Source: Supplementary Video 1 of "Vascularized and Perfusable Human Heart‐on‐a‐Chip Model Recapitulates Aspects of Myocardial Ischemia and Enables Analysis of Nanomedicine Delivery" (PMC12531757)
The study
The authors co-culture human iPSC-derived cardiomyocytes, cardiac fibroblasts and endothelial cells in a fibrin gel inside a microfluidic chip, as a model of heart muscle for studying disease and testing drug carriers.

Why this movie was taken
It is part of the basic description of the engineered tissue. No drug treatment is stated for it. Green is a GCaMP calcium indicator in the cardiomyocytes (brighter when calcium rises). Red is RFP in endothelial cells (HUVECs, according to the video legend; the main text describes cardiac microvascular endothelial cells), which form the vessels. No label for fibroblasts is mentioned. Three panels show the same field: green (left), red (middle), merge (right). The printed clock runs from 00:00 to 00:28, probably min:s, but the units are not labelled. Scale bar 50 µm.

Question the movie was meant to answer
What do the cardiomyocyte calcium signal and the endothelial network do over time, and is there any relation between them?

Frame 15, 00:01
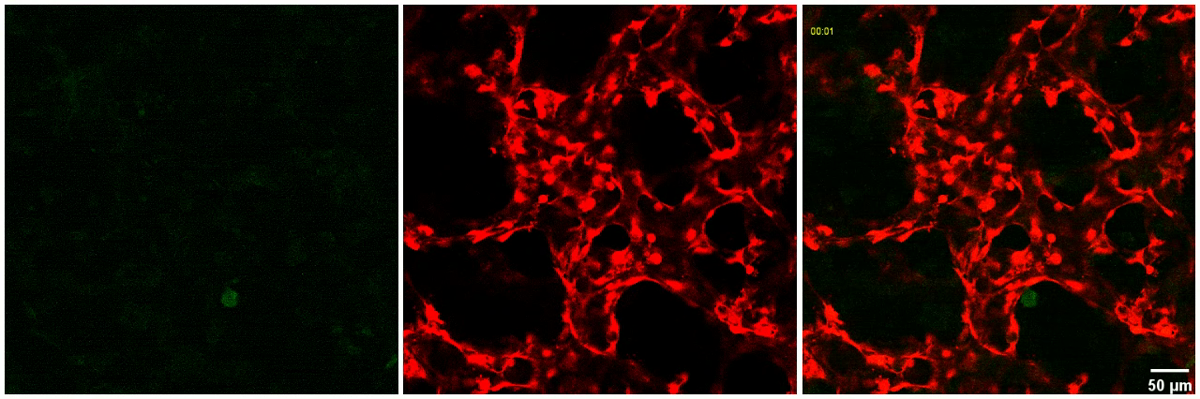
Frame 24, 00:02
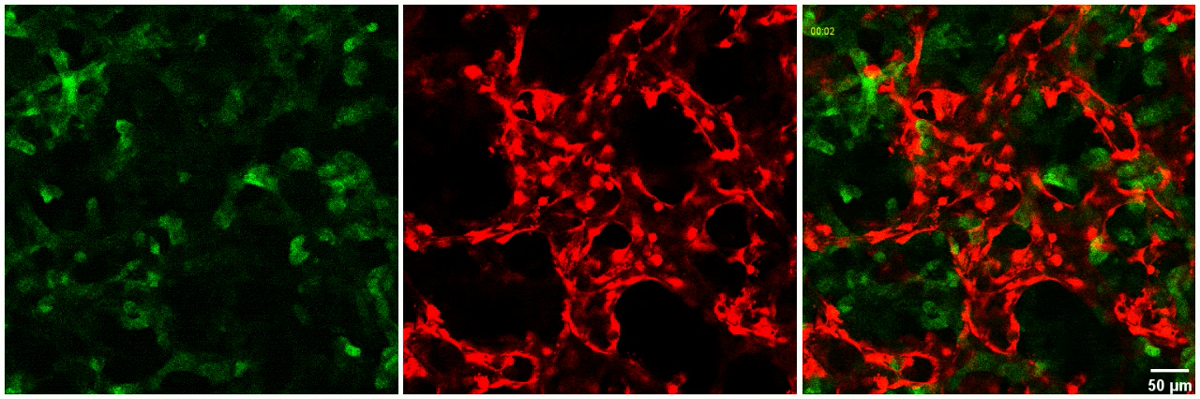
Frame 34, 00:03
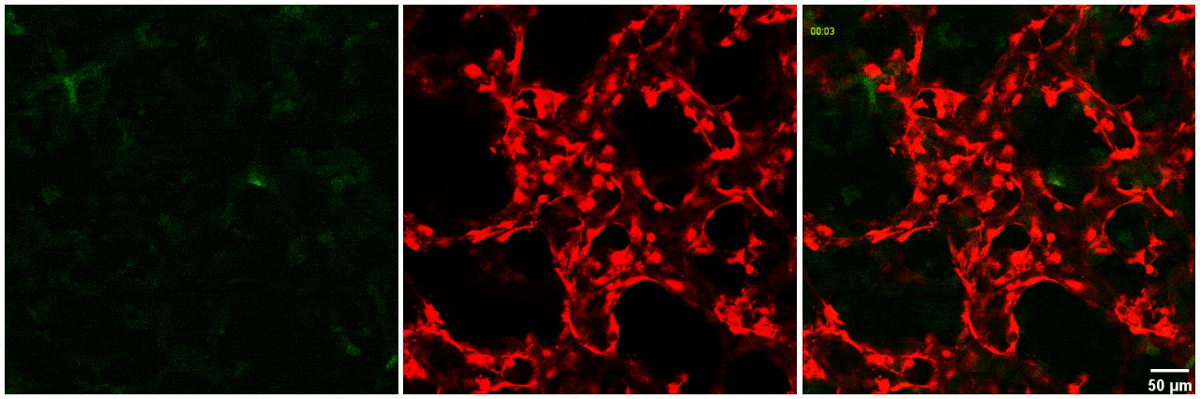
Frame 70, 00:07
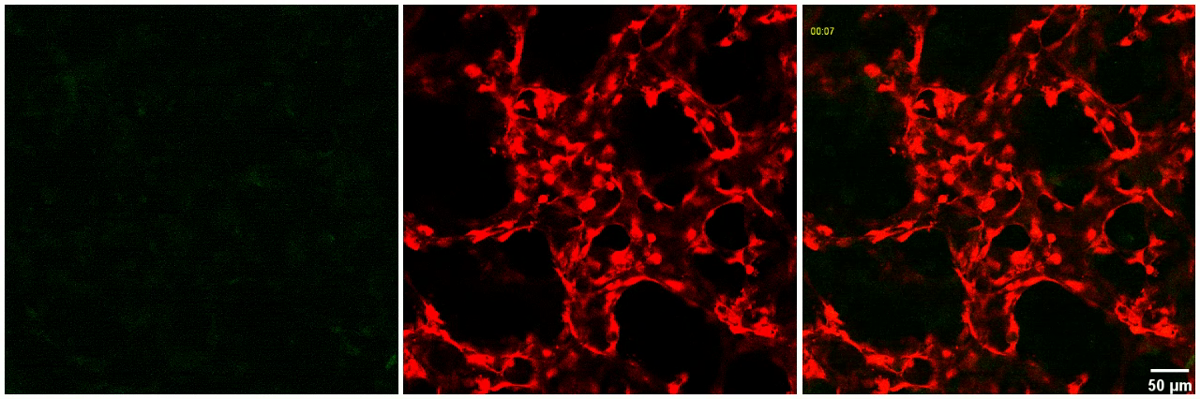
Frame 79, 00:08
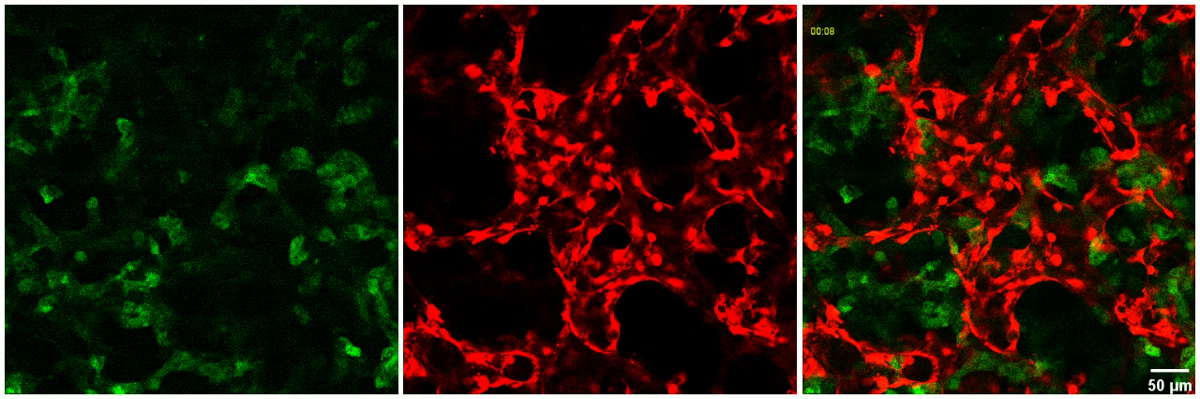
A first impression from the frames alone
A weakly coupled cardiomyocote-like cell alternates between firing early and late relative to the tissue beat. The frames show this cell rising alone before beats one, three and five (frames 15, 130, 244-245), each time within about a second of the beat. In beats two and four (frames 89, 204) it rises late instead. Its gaps of about 7, 4.5, 7.5 and 4 seconds add up in pairs to about two tissue periods, so the first five rises repeat every two beats. Inference: two oscillators may be weakly locked with an alternating phase, rather than one cell firing at random. The tissue's slow diastolic depolarisation could bring the cell to threshold early through a high-resistance junction. After an early rise the cell would be refractory to the beat, and after a silent diastole it would respond late. The late rise near clock 27 breaks strict alternation, and six events are too few to exclude chance.

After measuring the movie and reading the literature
One heart cell fires off the tissue beat
In engineered human heart tissue that beats together about every 5.7 seconds, one round cell close to a vessel flashes with calcium at its own irregular times, before some beats and after others, but six flashes are too few to show whether its timing is locked to the tissue.

Heart cells that are wired together fire together. In this movie nearly all of them do: 99.2% of strongly active pixels rise with a tissue beat that returns every 5.4-5.9 s. One round cell, about 20-24 µm across and near an endothelial cord, does not. It is the only out-of-phase object in the field. It flashes six times, to five or more times its resting displayed brightness, while its surround stays dark. The first reader was right about the cell and nearly right about its timing; the second rise begins at frame 84 rather than 89.

The tests that would settle its coupling (long fast recording, pacing, staining) cannot be run here. The movie also has fewer data than it seems: 59 distinct images, about 0.49 s apart. Because the microscope scans line by line, I timed each beat from the bright front crossing the image and compared it with the cell at its own row. The rises fall about 0.5 s before beat 1, 0.6 s after beat 2, 0.8 s before beat 3, 1.2 s after beat 4, and 0.7 s before and 1.7 s after beat 5.

Does the tissue set this timing? Against independence, alternation over the first five of six rises appears in only 0.1-2.2% of simulated trains under three models. But the pattern was picked after the fact, and if the cell's own train is kept and the beats are shifted it appears in 20%. The empty middle of diastole has a chance probability of 5-13%. The sixth rise gives beat 5 two partners, and late lags lengthen without overlapping, unlike fixed conduction; published fibroblast bridges delay by milliseconds (PMC3123623).

One hint deserves mention. Two cycles without a beat inside them last about 4.2 s, and two with an early beat last about 7 s. Phase resetting, as known in human stem-cell-derived heart spheroids (PMC12900431), would do this. The fifth cycle, also with an early beat, lasts only 2.5 s and speaks against it.

Artefacts are unlikely: the red network is still when the cell fires alone, and leak into red is no larger than elsewhere. In the three other calcium movies, 76 of 1,173 maxima keep a steady phase off the main beat; none alternates strictly, though that test is weak. The paper cites this movie only for cell contact during beating, and plots asynchronous rows in treated chips.

Conclusion: a real off-beat cell, probably an isolated cardiomyocyte with its own irregular rhythm. Alternating phase locking is neither shown nor excluded.

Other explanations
1) Weak phase-resetting coupling without stable locking (modulated-parasystole type), about 28%.
FOR: the two cycles with no beat inside them last 4.4 and 3.9 s, while two with a beat soon after firing last 6.9 and 7.4 s, as if an early beat delays the next firing (inference, 4 of 5 intervals). 
AGAINST: the fifth interval, also with an early beat, is 2.5 s. A steep point on the response curve could rescue this (PMC12900431 reports stimuli that either delay or trigger near its discontinuity), but that is an untested escape. No formal phase-response fit was made; five intervals cannot support one.
2) Stable two-beat alternating locking, as the first reader proposed, about 8%.
FOR: early rises recur every 23 images, close to two tissue periods; 0.1-2.2% chance under three null models. 
AGAINST: beat 5 has two rises, late lags lengthen, and the 20% null. The proposed slow diastolic depolarisation needs voltage and was not tested.
3) Mechanical triggering by contraction, about 3%.
FOR: the nearby vessel network shifts by up to about 1 px at each beat. 
AGAINST: three of six rises come before any motion, and lags after motion vary by about 1 s.
4) Artefact, under 1%: leak between channels, movement into focus, or spliced frames. When the cell fires alone the red network is still (local shift 0.02-0.06 px at images 3, 26, 49). Its red signal does follow its green (r 0.89), but with a slope (0.043) below that of other green pixels (0.075), as leak would give. Duplicated frames change only the sampling.

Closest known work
NEAREST: PMC12900431 (opened, passages): phase response curves of human iPSC-cardiomyocyte spheroids; stimuli delay or trigger the next beat, giving N:M locking and parasystole. Same: a human stem-cell-derived oscillator that can run against a second rhythm. Differs: driven spheroids, voltage recording, many more cycles. Left as new: one undriven, off-beat cell inside a spontaneously beating vascularised tissue, seen once, with six rises.
PMC3123623 (opened, passages): mouse cardiomyocytes linked through one fibroblast (0.7-6 ms delay) or two (11 ms), with loss of synchrony. Same: weak link through other cells. Differs: lags here are at least about 30 times longer (0.36 s or more against 11 ms), so a simple fibroblast bridge does not explain them.
PMC8178324 (opened, passages): isolated hES and mouse cardiomyocytes have widely scattered intervals; clusters settle on longer synchronised ones. Same: a single cell less regular and on average faster than the tissue (5.0 against 5.7 s). Differs: not imaged beside beating tissue.
PMC13271624 (opened, passages): connexin-43 vesicles improve synchrony of hiPSC-cardiomyocytes; background that such cells couple poorly.
PMC9780451 and PMC5797104 (abstract only): non-uniform firing of pacemaker cells; mechanical entrainment.

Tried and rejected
Searched the field for other out-of-phase cells (none). Tested cell motion and red-channel leak as causes (rejected). Looked for a fixed conduction lag (rejected; late lags do not overlap). Looked for a single regular period (residuals up to about 4 images). Looked for alternators in three calcium movies: a looser sign test flagged 7 maxima, three of them firing about twice per beat and four with only four peaks; the strict test left none, with little power. A fixed-window clustering test in a check gave 0.06% and 1.4% but was mis-specified, since its upper limit excluded the observed train only through a boundary (observed 'False'); it was replaced by the largest-gap test in a check (5% and 13%).

